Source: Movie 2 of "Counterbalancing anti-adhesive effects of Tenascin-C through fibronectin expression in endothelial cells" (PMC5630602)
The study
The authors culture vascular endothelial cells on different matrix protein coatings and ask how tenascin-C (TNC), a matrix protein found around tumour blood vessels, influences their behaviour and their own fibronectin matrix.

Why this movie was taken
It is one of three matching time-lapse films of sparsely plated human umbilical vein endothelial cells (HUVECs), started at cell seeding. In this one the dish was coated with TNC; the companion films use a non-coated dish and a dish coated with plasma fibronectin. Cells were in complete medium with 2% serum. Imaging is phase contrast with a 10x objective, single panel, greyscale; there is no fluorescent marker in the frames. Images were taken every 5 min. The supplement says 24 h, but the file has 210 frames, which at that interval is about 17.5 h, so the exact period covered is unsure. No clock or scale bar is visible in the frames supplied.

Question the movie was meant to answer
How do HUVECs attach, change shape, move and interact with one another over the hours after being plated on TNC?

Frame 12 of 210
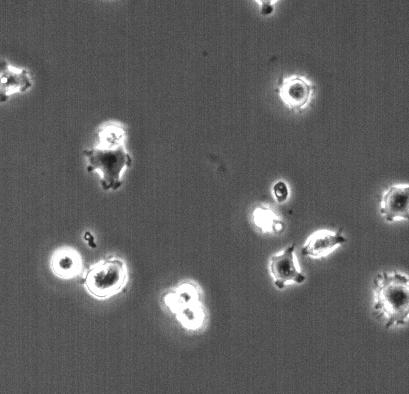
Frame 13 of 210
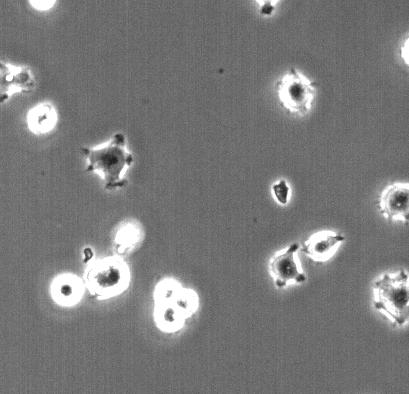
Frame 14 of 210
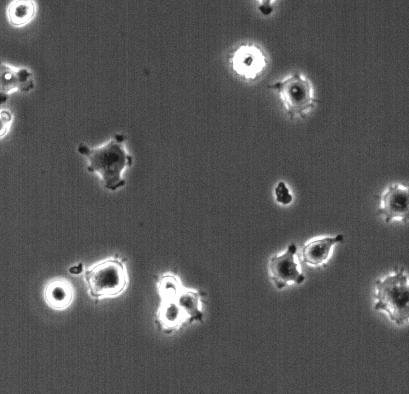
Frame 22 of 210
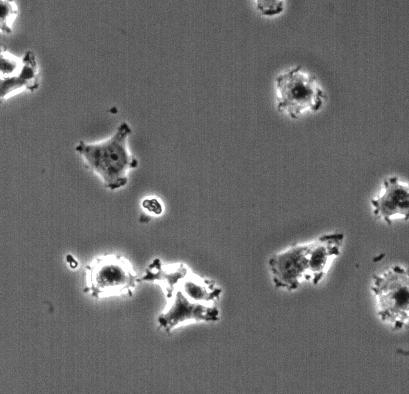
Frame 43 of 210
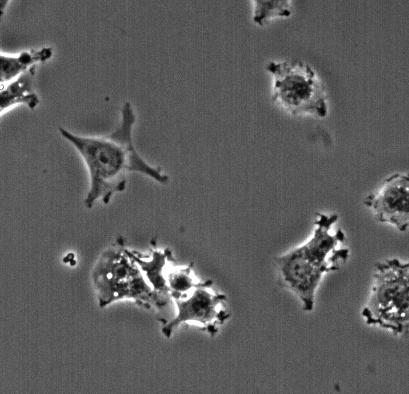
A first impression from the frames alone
Protrusion style shifts from phase-dark knobbed points to thin smooth lamellae. Seen: up to roughly frame 100 most protrusions end in compact phase-dark knobs, with strongly concave bright edges between them. From about 126 more cells carry wide, thin, pale lamellae, although knobs persist. The first exception is the large granular cell, already with a lamella around 43-66. My notes report smooth lamellae within 30 min on the companion coatings. Inference: the knobs may be patchy TNC adhesions, and the slow shift could mark the substrate becoming conditioned by cell-made fibronectin or adsorbed serum protein. Cell recovery from detachment is an alternative.

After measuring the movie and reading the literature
Vessel cells on tenascin slowly regain flat edges
In one film, human vessel-lining cells on tenascin-C first held on with dark-tipped arms and after about ten hours had more thin flat edges; the paper's own blocking pictures suggest, but this film cannot test, that the cells' own fibronectin is the reason.

What cannot be shown comes first. This is one field of one TNC film. No conditioned dish, timed fibronectin block or staining accompanies it, and no later division was found after the early ones. So the style change is seen; its cause is inferred.

The change itself is real here. Dark tips stay near 12 per 1000 pixels of cell edge from frame 31 to 120, then fall to about 5-6, while the pale flat share of the edge climbs from 0.10 to 0.54. In 2 of 2 companion coatings the pale share starts near 0.5 and does not climb. Two corrections are needed. Dark marks also decline on uncoated plastic, from 13.0 to 6.5, only earlier; there they are ruffles along a flat lamella. And small islands on TNC do not lose tips; the clusters do.

That makes cell contact a serious rival. It is not sufficient alone, because the pale share within TNC clusters rises from 0.14 to 0.53 while uncoated clusters stay between 0.52 and 0.59. But isolated cells are too few late in the film to separate time from contact.

Recovery from detachment looks less likely. One of one daughter pair followed closely on TNC re-spread with dark tips about 5 h in, whereas one of one pair on each companion re-spread flat. These divisions happened at different times, and the pFN field was crowded, so this is suggestive only. Serum fibronectin is unlikely, since the serum was fibronectin-depleted.

The best support is in the paper. At 17 h on TNC, 6 of 6 fields each of fibronectin knockdown, anti-alpha5beta1 and FUD contain bright or dark-tipped armed cells like the early frames, while 5 of 6 control knockdown fields show flat edges. This is my unblinded reading, and some treated cells do have flat parts. Fibronectin-deficient cells are also more armed without TNC. The authors already conclude that the cells' own fibronectin counteracts TNC, and Fig. 3a appears to show mirrored stills of this film. I put this explanation at about 60%.

Two parts of the first interpretation lack support. Old tracks do not specifically favour lamellae on TNC: the same gap between re-covered and virgin ground appears on uncoated plastic. And phase contrast cannot show that tips are patchy TNC adhesions.

What remains beyond the source is a modest, single-film time course. Figs S10 and S2 were not opened as images.

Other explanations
(a) Cluster growth or cell-cell contact, about 20%: small TNC islands keep their tips while clusters lose them. Against it as sole cause: inside clusters the TNC pale share still climbs while non-coated clusters are constant. Late isolated cells on TNC are nearly absent (n=2 island-frames at 141-180), so this cannot be settled. 
(b) Recovery from detachment, about 8%: against it, cells on the two companion coatings spread in the first frames, and 1 of 1 close-up TNC daughter pair repeated the dark-tipped style about 5 h in. One event only; slow recovery specific to TNC is not excluded. 
(c) Adsorption of another serum protein, or loss of the TNC coat, about 7%: no measurement against it in this film; it does not by itself explain the 17 h shFN and FUD fields. 
(d) Local fibronectin footprints, about 5%: re-covered ground is paler than virgin ground on TNC (0.34 vs 0.23, frames 101-140; 0.42 vs 0.26, 141-180), but the gap is as large or larger on uncoated plastic (0.55 vs 0.28; 0.59 vs 0.37). Not TNC-specific, so not support. This does not exclude FN carried with cells or spread over the dish. 
(e) Focus or brightness drift, under 3%: normalised frames; companion films do not climb. Background in the TNC film does vary (120 to 72).

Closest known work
Nearest: PMC5630602 (source; opened): same cells and film, and in effect the same explanation. What is left as new is only the measured edge-style time course in one film (plateau of tips to about frame 120, then a fall) and the single re-spreading comparison. 
PMC7725900 (review; passages opened): TNC is poorly adhesive and inhibits fibroblast spreading on fibronectin; no endothelial time course in the passages read. 
PMC5695906 (passages opened): fly hemocytes' own laminin stabilises lamellipodia; same principle, different protein, cell and setting. 
PMC7079544 and PMC8106957: search abstracts only, not opened.

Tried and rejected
First dark-edge measure was rejected: it missed visible tips, and it rose rather than fell in mid-film on TNC (about 2.8 at frames 31-45 to 5.3 at 106-120, then 3.0); replaced by a top-hat count checked on overlays. Footprint test: gap also in the non-coated film, so rejected as support. Dark marks as a TNC signature: rejected. Search for late rounding on TNC: only rounded cells at frames 54-60, 58-63, one at the frame edge at 56, and an incomer at 67-71 met the size criterion used. Tip identity cannot be read from phase contrast.

